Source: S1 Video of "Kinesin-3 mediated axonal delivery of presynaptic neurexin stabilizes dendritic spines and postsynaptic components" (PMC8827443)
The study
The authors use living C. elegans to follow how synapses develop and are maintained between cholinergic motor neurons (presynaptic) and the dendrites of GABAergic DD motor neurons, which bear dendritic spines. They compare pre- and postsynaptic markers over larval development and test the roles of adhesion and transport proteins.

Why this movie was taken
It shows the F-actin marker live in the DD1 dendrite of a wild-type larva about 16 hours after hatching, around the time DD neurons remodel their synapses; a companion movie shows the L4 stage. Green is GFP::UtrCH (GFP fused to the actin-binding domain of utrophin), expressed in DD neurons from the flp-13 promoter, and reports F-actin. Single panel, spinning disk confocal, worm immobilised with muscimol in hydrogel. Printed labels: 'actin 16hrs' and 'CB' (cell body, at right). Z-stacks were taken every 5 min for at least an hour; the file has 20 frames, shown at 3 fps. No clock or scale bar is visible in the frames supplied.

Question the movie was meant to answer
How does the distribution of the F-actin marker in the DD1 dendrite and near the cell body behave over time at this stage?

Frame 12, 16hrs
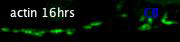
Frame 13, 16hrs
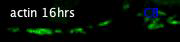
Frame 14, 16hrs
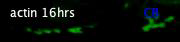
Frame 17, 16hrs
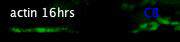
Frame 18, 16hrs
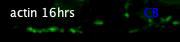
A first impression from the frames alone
The changing actin pattern may keep returning to the same three-site layout. Seen: the clustered frames 12, 13, 15 and 20 (and more weakly 14) share an order: a long outer segment, a small middle patch, then an end patch nearer the soma. Positions are similar apart from modest shifts, and the order resembles frames 1-5 (outer pair, weak middle site, end cluster). Frames 17 and 19 look nearly continuous in between. Inference: F-actin may fill and empty around sites with positional memory, perhaps set by adhesion molecules, receptors or apposed cholinergic terminals, rather than forming at random. This qualifies the notes' picture of labile patches with no settled arrangement. Three broad sites could also match by chance.

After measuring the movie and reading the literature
Actin pattern does not return to its start
In one young worm's nerve-cell dendrite the later actin patches tend to share a dark gap and a neighbouring bright patch near the bend towards the cell body, but the pattern does not come back to the arrangement seen at the start.

Does actin in the young DD1 dendrite keep coming back to the same three places, as if sites were marked before spines exist? Two tests that the claim needs come out against it, and a third cannot be run.

First, the later pattern does not return to the start. Allowing 10 px of shift, 1 of 15 late frames (frame 10, not a named one) matches the early template better than shuffled profiles; the five named frames as a group do not (p=0.33), while 5 of 5 left-out early frames do. Second, recurrence is lost when frames are fully registered to a dim soma-side landmark (p=0.30-0.43). The landmark is imperfect because the worm moves non-rigidly, and partial registration keeps the effect (p=0.002-0.006). Third, whether sites face synaptic inputs needs receptor, presynaptic and membrane channels, which this movie lacks.

What is seen is narrower. A strict three-part layout occurs in 5 of 15 late frames: 7, 13, 14, 15 and 20; frame 12 does not qualify. Frames 7-20 share more structure in image coordinates than shuffles (p=0.001-0.003), but stopping the window at x=64 abolishes this (p=0.67), although two fixed sites there would have been found with 2 px jitter (97%). What recurs is a gap near x=65, with a dip in 13 of 14 frames, and the patch beside it at 70-79. Even this is soft: an unbiased gap count gives p=0.07, peak positions p=0.66, and the link between gap and tissue landmark weakens once the shared time trend is removed. With 4-6 px of error, recurring sites would often be missed, so hidden memory is not excluded.

The cause is untested. The end patch lies near the bend to the soma; in one membrane-labelled larva of the same age the junction is brighter, and S4 shows the same bend, so shape or focus is the simplest source. Compression steps at x=64 and 80 may sharpen edges, but S6D shows similar patches.

The source paper already plots the behaviour: 16 h line scans scatter, whereas 24 h and L4 overlie, in line with our L4 measurement (r 0.98-0.99), and its text calls early actin highly dynamic. The nearest other paper opened is on fly dendrites, where moving actin blobs stall at future branch points. The returning three-site layout is not supported. One proximal gap in one animal is left, with ordinary explanations.

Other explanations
1. Positional memory at future synaptic sites (about 0.10). For: gap position follows the soma-side landmark (n=13 frames, r 0.72 automatic, 0.80 hand-corrected). Against: both also trend with time (gap-time r 0.69); with time removed r falls to 0.37 / 0.57 and frame-to-frame changes give 0.15 / 0.38; one place recurs, not three; no match to the start; full registration removes it. Needed and unavailable: receptor, active-zone and membrane channels.
2. Compression grid shaping patch edges (about 0.15 as main cause). For: steps at x=64 and 80; at x=80 in 8 of 14 frames. Against: gap varies 61-69; recurrence as strong with a 25-50% shift; S6D, a figure not made from the AVI as far as can be told, shows the same patches at 30 and 60 min.
3. Chance plus selection of similar frames (about 0.10). For: gap occupancy p=0.07, several windows tried without correction. Against: whole-set p=0.001-0.003.
4. Focus or movement: contributes to the changing look. Soma-side structures shift about 10-20 px around frames 5-8, the proximal process fades in and out, and in S3 the soma fades and returns. Not separable from actin turnover without a membrane channel.

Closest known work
PMC8827443 (source, opened): same movie, shown as variable line scans.
PMC6168249 (opened, selected passages), nearest other paper: in Drosophila sensory dendrites actin blobs move at about 1 um/min and stall where branches will form. Same: mobile shaft actin with preferred stopping places. Differs: species, neuron, dendrite label present, sites defined by branching; passages read report no return to a whole layout.
PMC6802951 (opened, selected passages): L4/adult DD spines with LifeAct; dynamic actin in mostly stable spines. Differs: stage and site.
PMC4381785 and PMC8290545 (abstracts only): actin patches seeding filopodia; actin in PVD branching.
What is left as new: only the weak single-gap recurrence in one animal.

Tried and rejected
Unregistered, lag-allowed and landmark-registered correlations; fractional registration; peak occupancy p=0.66; windowing; implanted controls; compression-grid check; gap occupancy p=0.07; gap-landmark link, weakened once time is removed. A check stopped with an index error before its last tests; implants and troughs were rerun in a check. Some landmark positions in checks were hand-corrected; automatic ones give the same verdict. No correction for the number of windows tried.

